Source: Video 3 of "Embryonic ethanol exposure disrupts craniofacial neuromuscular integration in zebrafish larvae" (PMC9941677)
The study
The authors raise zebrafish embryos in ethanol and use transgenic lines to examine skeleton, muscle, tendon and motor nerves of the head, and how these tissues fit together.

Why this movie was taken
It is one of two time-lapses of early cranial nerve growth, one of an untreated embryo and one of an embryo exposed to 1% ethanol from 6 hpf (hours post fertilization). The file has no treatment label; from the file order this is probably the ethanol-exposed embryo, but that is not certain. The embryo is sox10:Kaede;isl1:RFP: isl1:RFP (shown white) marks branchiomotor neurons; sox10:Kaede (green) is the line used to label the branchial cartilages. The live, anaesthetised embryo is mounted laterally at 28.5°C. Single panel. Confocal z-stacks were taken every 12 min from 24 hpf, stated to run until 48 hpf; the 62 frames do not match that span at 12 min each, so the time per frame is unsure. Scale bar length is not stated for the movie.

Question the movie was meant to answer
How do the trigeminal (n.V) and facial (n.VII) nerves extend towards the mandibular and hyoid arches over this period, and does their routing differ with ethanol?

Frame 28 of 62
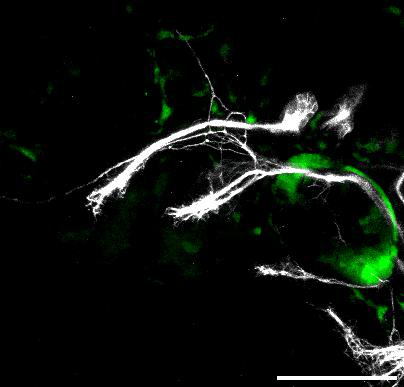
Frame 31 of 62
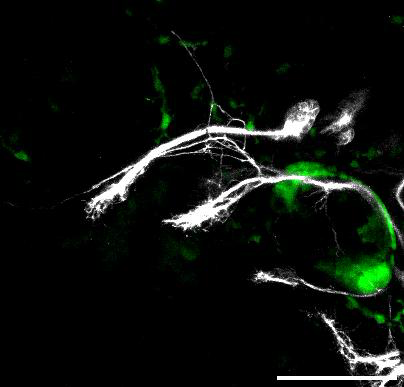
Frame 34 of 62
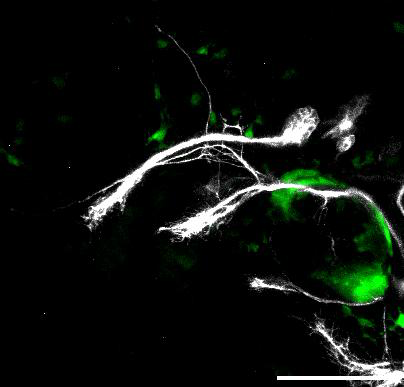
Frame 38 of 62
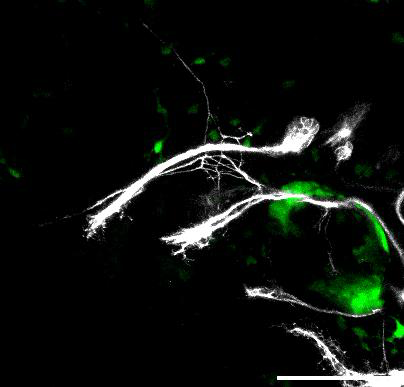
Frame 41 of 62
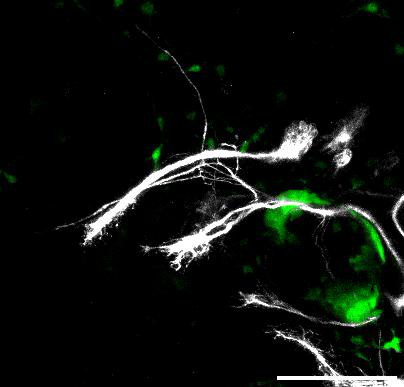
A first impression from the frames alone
The dorsal axon may be a facial-side axon crossing n.V, not a branch of n.V. Seen: from about frame 28, and very clearly at frames 46-62, the base of the dorsal process on the upper edge of n.V sits directly above the point where the fascicles touch the lower edge. The two stay aligned through drift and remodelling of the fascicle network. Around frames 48-54 the n.V bundle shows a small notch at the same place. Inference: an axon could run from the n.VII branch point up a fascicle, straight across n.V and on dorsally. This would join two oddities treated separately in the notes and give the process a possible source. Two structures attached at one weak point of n.V, or depth overlap, could look the same.

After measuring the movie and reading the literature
Facial-side fibre seems to cross another nerve
In both zebrafish embryos filmed, a thin nerve fibre that runs up towards the top of the eye leaves the jaw nerve (V) exactly opposite a strand from the facial nerve (VII), so it may be a facial-side fibre crossing nerve V rather than a branch of it; its source was not traced.

What could not be tested comes first: there are no z-planes, no single-cell labels and no lateral line marker, so neither the source nor the identity of the fibre is proved.

A thin isl1:RFP fibre rises from the trigeminal motor nerve (n.V) towards the top of the eye. The first reader noticed that its base sits opposite the point where fascicles from the facial nerve (n.VII) meet n.V. That is right. In the main movie the two stay within 6 px in 53 of 53 frames measured, and in Video 2 within 4.1 px in 28 of 28 frames where both were detected: 2 of 2 embryos. Two thinner fibres in the main movie have partners too, though more loosely in late frames.

The best direct evidence comes before the reader's window. In about frames 9-15 n.V is dim and fibres are seen running through its width at two sites, one of them joining the dorsal process. The main fibre's own base is never seen inside unsaturated nerve. In Video 2 an apparently unbroken line runs from the n.VII branch point across n.V, and the fascicle is present before the dorsal tip lengthens. A facial-side fibre crossing n.V is therefore the best reading (about 65%).

Several measurements do not help it. The main offset changes sign (+3.5 to -3.9 px). Late offsets reach 8 px for the middle pair and 16.9 px for the posterior one. A whole-profile cross-correlation failed in the main movie, and a second tracker gave offsets to -14 px, which I judge a tracking failure. The middle fibre heads down towards the n.VII motor arbor rather than clearly along the proposed fascicle. Bits of the distal process show before its base in main frames 3-6, near noise. The notch is brief and uninformative.

For identity, the untreated embryo in Figure 8C has a red fibre arching over the eye and others entering the ear. The supraorbital lateral line takes this route from about 25 hpf, and efferents are known to follow head lateral line nerves. A normal lateral line efferent is thus plausible, but inferred, and it would be early compared with the 8-14 h lag in the trunk. Ethanol is unlikely to be the cause, since the fibre is in both movies.

The paper pictures the fibre without describing it in the passages read. The nearest paper opened, PMC8255702, describes such efferents at 5 dpf without this crossing. Higashijima 2000 could not be opened and may show it. A trigeminal branch meeting the fascicle at one spot remains about 20% likely.

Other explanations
1. Trigeminal branch, with the VII fascicle ending on n.V at the same spot. For: no z data; main process base never seen inside n.V; offset changes sign. Against: 2 of 2 embryos, extra pairs in one, fibres visible through dim n.V at two other sites. 0.2.
2. Unrelated fibres overlapping by depth. Against: 53 of 53 and 28 of 28 frames aligned, 2 of 2 embryos. 0.05.
3. Growth from dorsal downwards, or a sensory neurite weakly labelled by isl1:RFP. For: distal pieces seen before the base in main 3-6 (near noise). Against: outward-lengthening tip in Video 2. 0.1.
4. Ethanol misrouting as the cause: present in both movies and a fibre over the eye in an untreated figure embryo, so disfavoured whichever way the movies are labelled; n is too small to test any difference in degree. Under 0.05; overlaps with the others.
5. Drift: explains the high r, not the small offsets.

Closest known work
Nearest opened: PMC8255702. Single inhibitory efferents enter the anterior lateral line and follow its sensory axons; back-fills from SO1-SO3 above the eye. Same: hindbrain efferents on head lateral line nerves. Differs: dmrt3a label, 5 dpf for the head, time-lapse of the posterior line only; no crossing of n.V in the passages read. Left as possibly new: an isl1+ fibre on this route in the first part of a 24 hpf-onward film, meeting n.V opposite a facial-side fascicle in 2 embryos.
PMC11844535 (opened): supraorbital primordium route and timing; sensory system, not efferents.
PMC5401870 (opened): inner ear efferents arise in r4 with facial motor neurons; supports a source, not this fibre.
PMC4365483 (opened): isl1:GFP time-lapse of these nerves, 24-36 hpf; no such fibre in the passages read; its movies not seen.
PMC6774115 (Higashijima 2000, the isl1 line; cited by PMC8255702 for efferent paths): could not be opened and may already show this.
PMC13061224: abstract opening only.

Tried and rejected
Cross-correlation of whole profiles, main movie (lag -19, r 0.26; horizontal fascicles fill the lower band). Ridge tracking of the middle crossing (jumped). Second peak-following tracker (stuck, offsets to -14). Raw correlations (inflated by shared trace origin). Trunk intensity at the main base (saturated). Notch (transient, ambiguous). Spacing between crossings as a test of co-movement (invalid, because the middle lower track had failed). Ethanol as the cause (fibre also in the companion movie and an untreated figure embryo).

